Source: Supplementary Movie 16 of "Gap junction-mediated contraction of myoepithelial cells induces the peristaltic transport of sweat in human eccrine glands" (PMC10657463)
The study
The authors isolate eccrine glands from fresh human skin, keep them alive in a dish, and film the coiled part in 3D by confocal microscopy to test how it responds to drugs that mimic or block nerve signals and cell-to-cell communication.

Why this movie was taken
It is one of two tests of inhibitors of the gap-junction protein Cx43. The gland was pretreated for 30 min, most likely with 50 µM 2-APB (also known to affect other calcium-related targets); the other drug, Gap27, is probably in Movie 17, but the supplied text does not label them individually. Pilocarpine (10 mM), a cholinergic agonist, is added at 10:00. Nuclei are stained with Hoechst 33342. Left: original nuclear signal in grey. Right: the same view with the starting image in green and the current time in magenta; overlap looks white or grey, and separated colours mean a changed position. Clock in min:s, 00:00 to 30:00, about 30 s per frame. No scale bar.

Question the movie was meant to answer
With the inhibitor present, do the nuclei change position before or after pilocarpine, and if so where and by how much?

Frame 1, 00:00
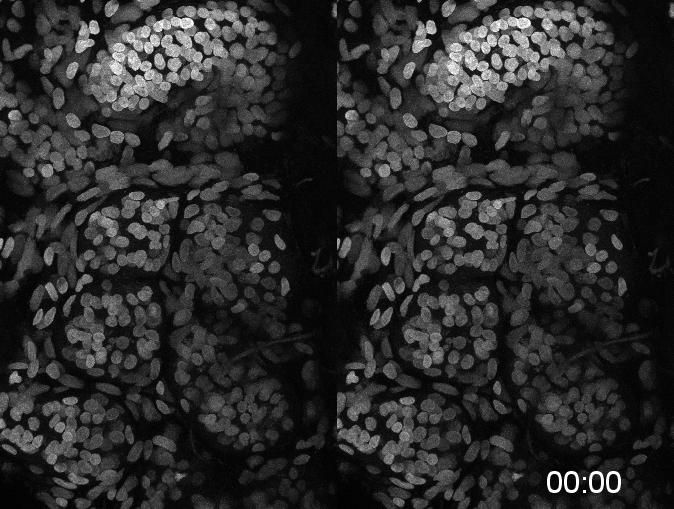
The coiled part of a human eccrine gland lies here as a folded tube cut at several levels, so one epithelium appears as neighbouring rounded or elongated profiles. Hoechst marks every nucleus but no cell type, so identities rest on shape and arrangement. The profiles with looser, irregularly spaced round nuclei are probably secretory coil, where clear and dark cells surround a lumen and myoepithelial cells wrap the base. The densely packed, regular nuclei of the large upper profile may be duct. Slender nuclei along the dark borders and between loops probably belong to myoepithelial cells, fibroblasts or vessels.

In sweat glands generally, acetylcholine acts on muscarinic receptors, raising calcium through IP3; secretory cells then move salt and water into the lumen, and myoepithelial cells contract. Gap junctions containing Cx43 could spread such signals between cells. Pilocarpine will mimic the nerve at 10:00, with nuclei serving as position markers for tissue movement. If the inhibitor is 2-APB, it can also block IP3 receptors and calcium entry, so a lost response would not implicate Cx43 alone.

The gland is now inhibitor-treated but unstimulated. Its nuclei are mostly smooth-edged and its loops intact, suggesting preserved tissue. The overlay matches perfectly because this frame is its own reference, so it says nothing yet about stability.

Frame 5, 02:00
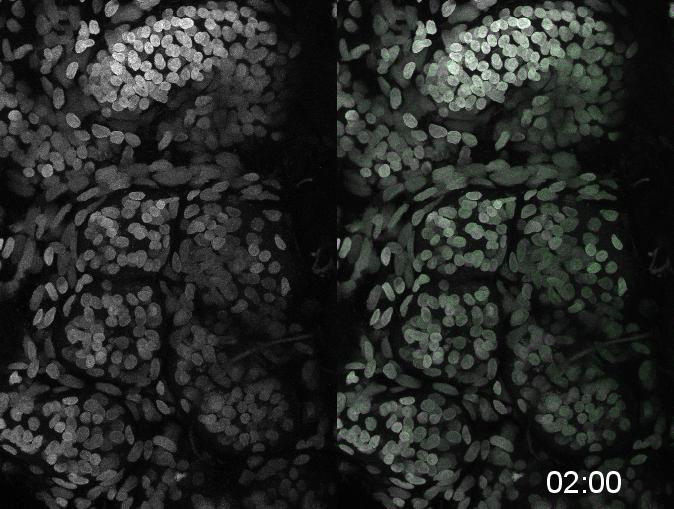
The unstimulated gland is at rest: over these two minutes its nuclei keep their places and neighbours, in the probable secretory loops, the densely packed upper profile and the slender cells between them. Neither the dark borders between loops nor the tube outlines visibly tighten, so there is no sign of myoepithelial contraction or of swelling in the secretory cells. The starting image now slightly dominates the overlay, but as a diffuse cast over nuclei that still overlap rather than as paired, displaced edges. That fits a modest loss of Hoechst signal, probably bleaching or a small focus change, more than tissue movement. The deeper, fainter loops blur a little, so small movements there would be hard to detect.

This quiet start is what a gland without cholinergic drive might show, and it need not reflect the inhibitor, since no untreated gland is present for comparison. It does begin a baseline for judging pilocarpine.

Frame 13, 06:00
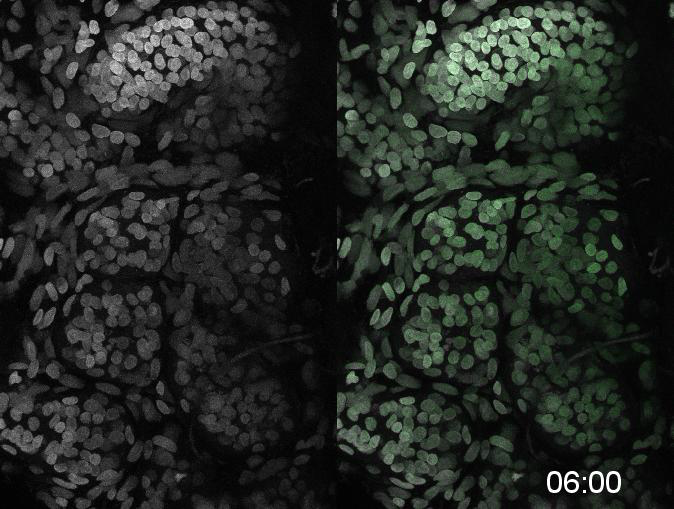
The gland stays at rest: over four more minutes without a cholinergic agonist, neither the probable secretory loops nor the densely packed profile visibly shortens, tightens or swells. The same nuclei keep their neighbours, including the short row below the densely packed profile and the slender cells around the loops, where myoepithelial pulling might show. Brief twitches that relax within the 30 s between frames could be missed.

The Hoechst signal keeps fading gradually, most in the already dim loops, so the starting image increasingly dominates the overlay. Because the nuclei still coincide, this supports bleaching, perhaps with a slight focus change, over tissue movement; there is no obvious nuclear shrinkage or fragmentation to suggest widespread cell death.

The inhibitor is therefore causing no visible ongoing movement, although any shift during the 30 min pretreatment would have preceded the reference image. Whether it blocks signalling remains untested until pilocarpine arrives.

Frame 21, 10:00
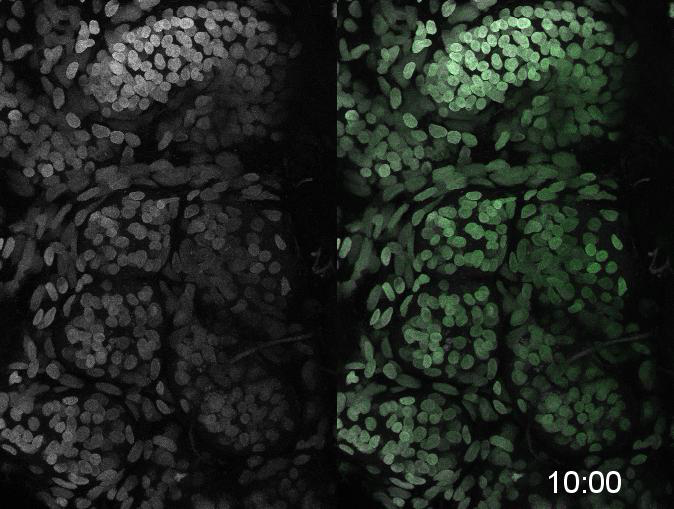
The gland reaches the moment of pilocarpine addition still at rest. Over the last four minutes, nuclei in the probable secretory loops, the densely packed profile and the slender cells around them keep the same positions and neighbours. The dark seams between loops neither widen nor close, so there is no visible sustained myoepithelial pull, secretory swelling or slow slackening of the coil. The Hoechst signal dims slightly further without paired, displaced edges, consistent with the bleaching already suspected.

This completes a ten-minute baseline in which tissue drift is too small to see, so a coordinated nuclear shift after this point would stand out, at least in the brighter loops. This frame marks the addition itself and cannot yet show a response: pilocarpine must still diffuse through the surrounding tissue to the muscarinic receptors, and any calcium rise would be invisible with a nuclear dye. Stillness here therefore says nothing yet about whether the inhibitor blocks signalling.

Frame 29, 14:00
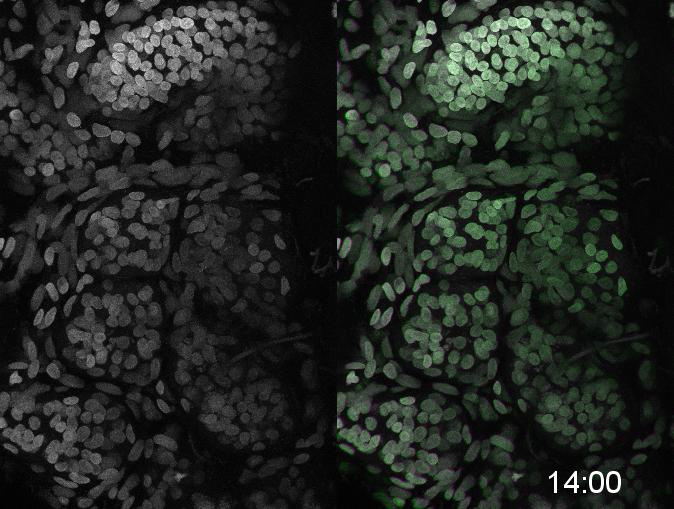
The gland answers the addition first with one quick, small shift and then with the start of a slow creep. Between 10:30 and 11:00 the lowest probable secretory loop and the slender cells below it move inward together, by a tenth to a sixth of a nuclear width within a single frame, and stay there. From about 12:30 the outer cluster beside the densely packed profile begins to drift slowly inward too, reaching about a tenth of a nuclear width by 14:00. The densely packed profile and central loops stay almost in register, with the same neighbours.

The quick shift carries cells outside the tubules along, does not grow in the next two minutes and follows the addition closely, so a mechanical disturbance of the explant is a likely cause. The slower creep would fit a drug diffusing inward and weak myoepithelial tension, but settling after the addition could do the same. The Hoechst signal, which had kept falling until about 11:30, turns upward from 12:00 in every part of the coil.

Most of the gland shows no strong contraction so far. That is compatible with inhibition, but this gland alone cannot establish it, still less single out Cx43.

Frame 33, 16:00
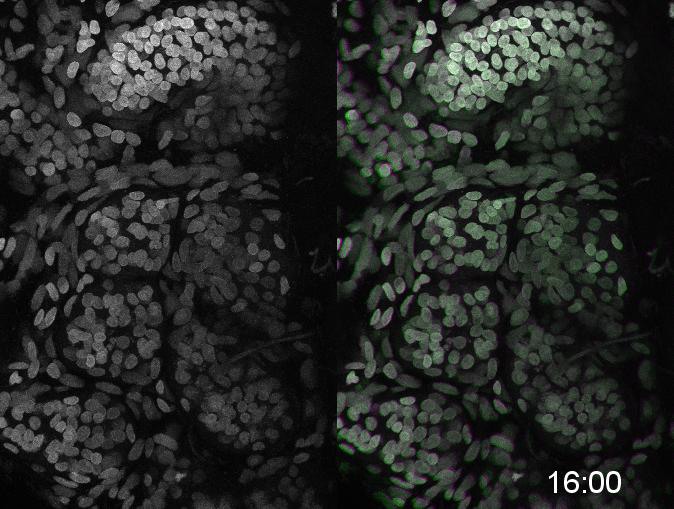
The gland is now drawing in slightly from its edges. Between 14:00 and 16:00 the nuclei of the outer probable secretory cluster beside the densely packed profile roughly double their offset, from about a tenth to a fifth of a nuclear width, toward the middle of the coil, and slender cells beside them move with them. The lowest loop creeps the same way more slowly. By 16:00 nuclei at the coil's opposite edge have also begun to move inward, by about a tenth of a nuclear width, while the central loops keep nearly the same positions and neighbours.

Movement toward the centre from both sides fits weak myoepithelial tension better than sideways drift. But cells outside the tubules join in and the shortening across the coil is still under 1%, so passive shrinkage or settling remains possible.

The Hoechst signal continues to recover throughout the coil. Bleaching would not reverse, so a depth change or fresh dye reaching the tissue is more likely; the cell-free surroundings brighten slightly as well, which a depth change alone does not readily explain. A strong, coil-wide contraction is still absent six minutes after pilocarpine.

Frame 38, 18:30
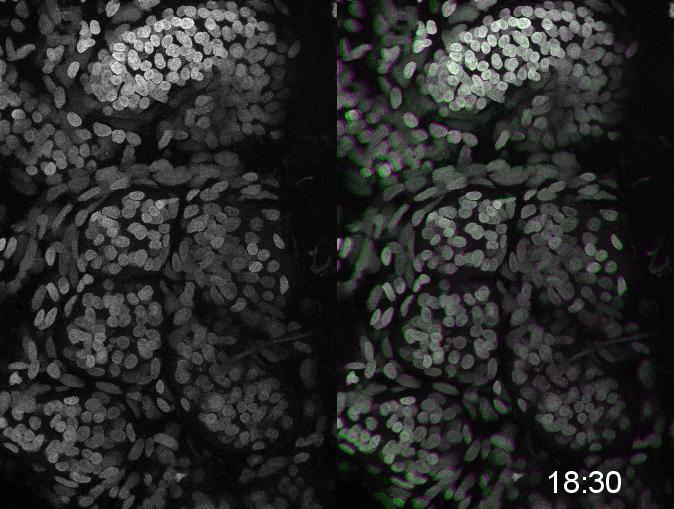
The gland goes on drawing in slowly from both sides, with no sudden pull. Between 16:00 and 18:30 the nuclei of the outer cluster beside the densely packed profile go from about a fifth to a third of a nuclear width from their starting places, toward the middle of the coil, and those at the opposite edge reach about a fifth in the reverse direction. The lowest loop has nearly stopped advancing. The central loops lie where the two movements meet, so their nuclei stay within about a tenth of a nuclear width, with unchanged neighbours and no narrowing obvious to the eye.

The whole coil has shortened by only about 1% along the line joining these edges. Such inward movement could be weak, residual myoepithelial tension, though slight shrinkage or settling of the explant could look the same.

The Hoechst signal recovers further, and some nuclei in the fainter loops look as bright as at the start. The same nuclei remain recognisable, so any depth change is probably small, and renewed dye uptake is an equally good explanation. Eight and a half minutes after pilocarpine, the weak response remains compatible with inhibition, without showing which target is blocked.

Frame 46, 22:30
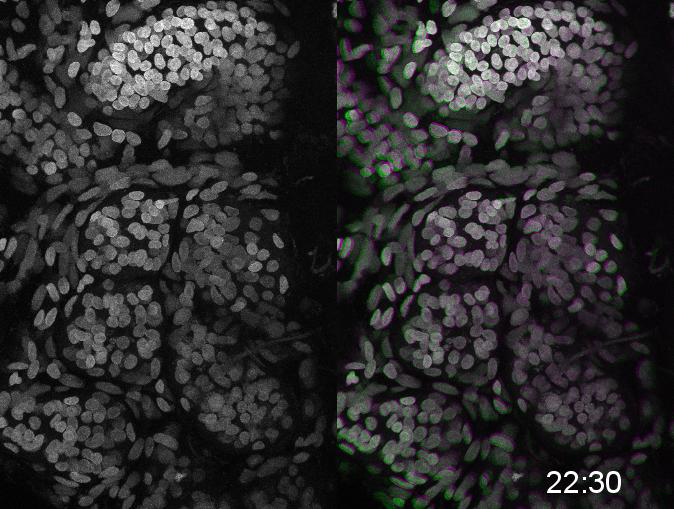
The gland's inward creep is now levelling off rather than building into a contraction. From 18:30 to 22:30 the shortening across the coil rises only from about 1.1% to 1.3%, less than half its earlier pace. The outer cluster beside the densely packed profile reaches about two fifths of a nuclear width from its start, while the lowest loop stays at about a fifth. Nuclei at the opposite edge, including the dimmer end of the densely packed profile, are now offset inward by up to about a quarter. The central loops keep their neighbours and, sitting in the middle, hardly change position.

The Hoechst signal also changes: from about 20:00 the fainter loops toward that opposite edge become brighter than at the start. This uneven gain could reflect a slight tilt, a depth shift or further dye uptake, and is not itself evidence of contraction.

A small movement that converges and then slows could be weak held myoepithelial tension, and slight shrinkage or settling of the explant could explain it as well. More than twelve minutes after pilocarpine, strong coil-wide shortening remains absent, consistent with inhibition but not proof of it.

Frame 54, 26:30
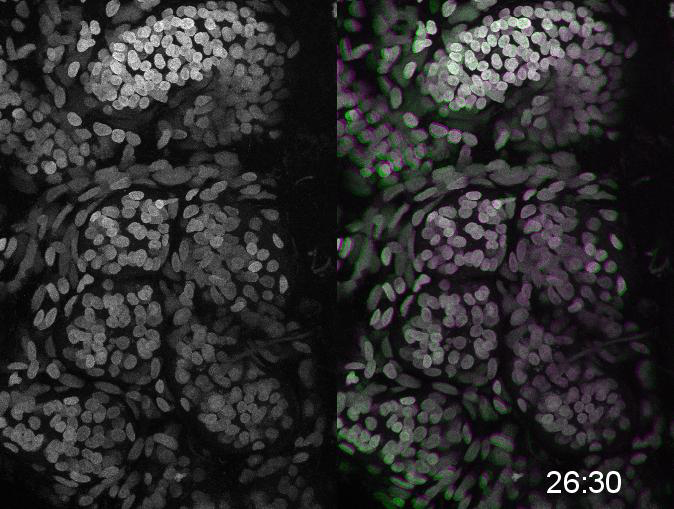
The gland has essentially stopped moving: over these four minutes it neither contracts appreciably further nor springs back. The inward offsets on both sides of the coil persist, largest in the outer cluster beside the densely packed profile, smaller around the lowest loop and at the opposite edge, and the overall shortening holds at about 1.4%. The central loops keep the same nuclei, neighbours and dark borders, so no marked myoepithelial tightening or secretory swelling appears. The fainter loops near the opposite edge stay brighter in Hoechst than at the start and gain only a little more, so whatever caused the gain, tilt or dye uptake, has nearly run its course.

This supports the plateau suspected at 22:30. A held, weak myoepithelial pull could look like this, but so could an explant that has shrunk or settled slightly and come to rest; relaxation would have favoured an active pull, and none is seen. Sixteen and a half minutes after pilocarpine, a slow diffusion delay is becoming a less likely reason for the missing strong contraction. Inhibition remains plausible, but its target is unresolved.

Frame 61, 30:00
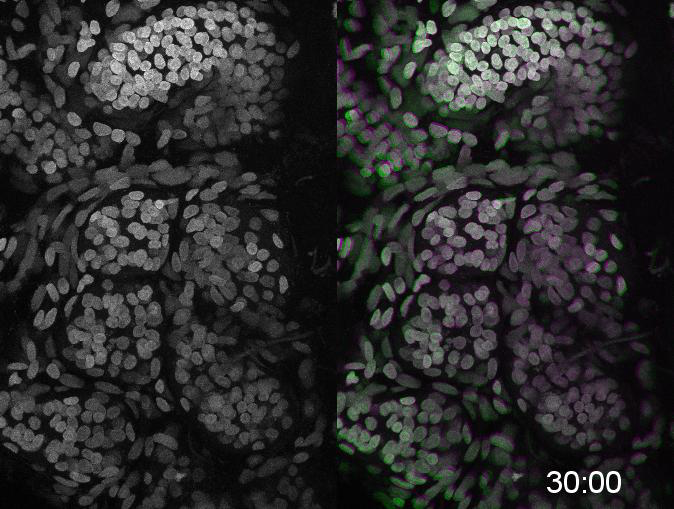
The gland ends the recording at rest, very slightly drawn in, with no late contraction, relaxation or visible swelling. From 26:30 to 30:00 the nuclei keep their places: the small inward offsets in the outer cluster beside the densely packed profile, around the lowest loop and at the opposite edge neither grow nor reverse appreciably. The central loops still hold their original neighbours and borders, and the Hoechst signal declines by only a few percent.

Overall, the nuclei stayed put before pilocarpine, then edges on both sides of the coil moved inward, by half a nuclear width at most and usually much less, and stopped. The coil shortened by little more than 1%. Twenty minutes at a high agonist dose makes slow diffusion an unlikely cause of the missing strong contraction. Blocked cell-to-cell or calcium signalling could explain it, but so could a poorly responsive gland. Secretion without tissue movement would also go unseen. Only matched glands given pilocarpine alone could separate these, and 2-APB's other targets would still leave Cx43's role open.

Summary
In sweat glands generally, cholinergic nerves raise calcium in the secretory coil: secretory cells release fluid and myoepithelial cells around them contract. Gap junctions could spread such signals between cells. Here Hoechst-stained nuclei act as position markers in an inhibitor-treated human coil.

From 00:00 to 10:00 the unstimulated gland rested, its nuclei keeping their places and neighbours while their signal dimmed. Pilocarpine was added at 10:00. Between 10:30 and 11:00 the lowest loop and nearby slender cells made one quick, small shift. From about 12:30 the coil then crept inward, first at the outer cluster beside the densely packed profile, later also from the opposite edge. The creep slowed after 18:30 and held from about 24:00. The middle of the coil stayed nearly in register because the two movements met there. Nothing visibly relaxed by 30:00.

The coil shortened by only about 1.4% along one axis. Weak myoepithelial tension, slight shrinkage or settling could explain this small, lasting change.

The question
The movie answers the positional question clearly, but the inhibitor question only partly. Before pilocarpine, nuclei moved by no more than about a twentieth of a nuclear width. Afterwards they moved typically by about an eighth, by two fifths in the outer cluster, and by half at most, perhaps 1–3 µm if these nuclei are of usual size; there is no scale bar. Frames 16:00, 22:30 and 30:00 show this.

Other glands in the study give a scale. In the pilocarpine control (Movie 6) nuclei typically moved by nearly a whole nuclear width and the field shortened by 7–8%. With atropine (Movie 7) they moved about as little as here, partly by drift. The comparison favours a reduced response, but it rests on single glands and fields. It cannot show that Cx43 was responsible: 2-APB inhibits several connexins (PMC11687724) and, at 30 µM or more, store-operated calcium entry (PMC7460636).

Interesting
1. Nuclei on both sides move toward the centre, clearly by 18:30, and individual probable secretory loops shorten by about 1–2% in one direction. Such convergence fits weak residual contraction better than uniform drift, though mild shrinkage, perhaps osmotic from the high agonist dose, could mimic it. The convergence is fairly certain, its cause is not. Track nuclei in 3D, with vehicle, osmotic and muscarinic-blocker controls.

2. The densely packed profile hardly shifts at its centre and shortens by about 1%, against 3–4% in the neighbouring cluster. If it is duct, which lacks contractile myoepithelial cells (PMC5479532), tension may arise mainly in secretory coil; but it also straddles the still middle of the field, and its dimmer end does move inward. Moderate to low confidence. Stain for smooth-muscle actin and duct markers after filming.

3. Hoechst signal falls until about 11:30, then recovers everywhere from 12:00 to about 22:30, most in the fainter loops and slightly in the cell-free surroundings. Bleaching alone cannot recover; fresh dye uptake, a small depth shift or altered tissue hydration could. The probable Gap27 movie (Movie 17) also brightens around its addition, so an effect of the addition is worth testing. The recovery is clear, its cause is not. Compare full z-stacks with a stable reference dye and a vehicle control.

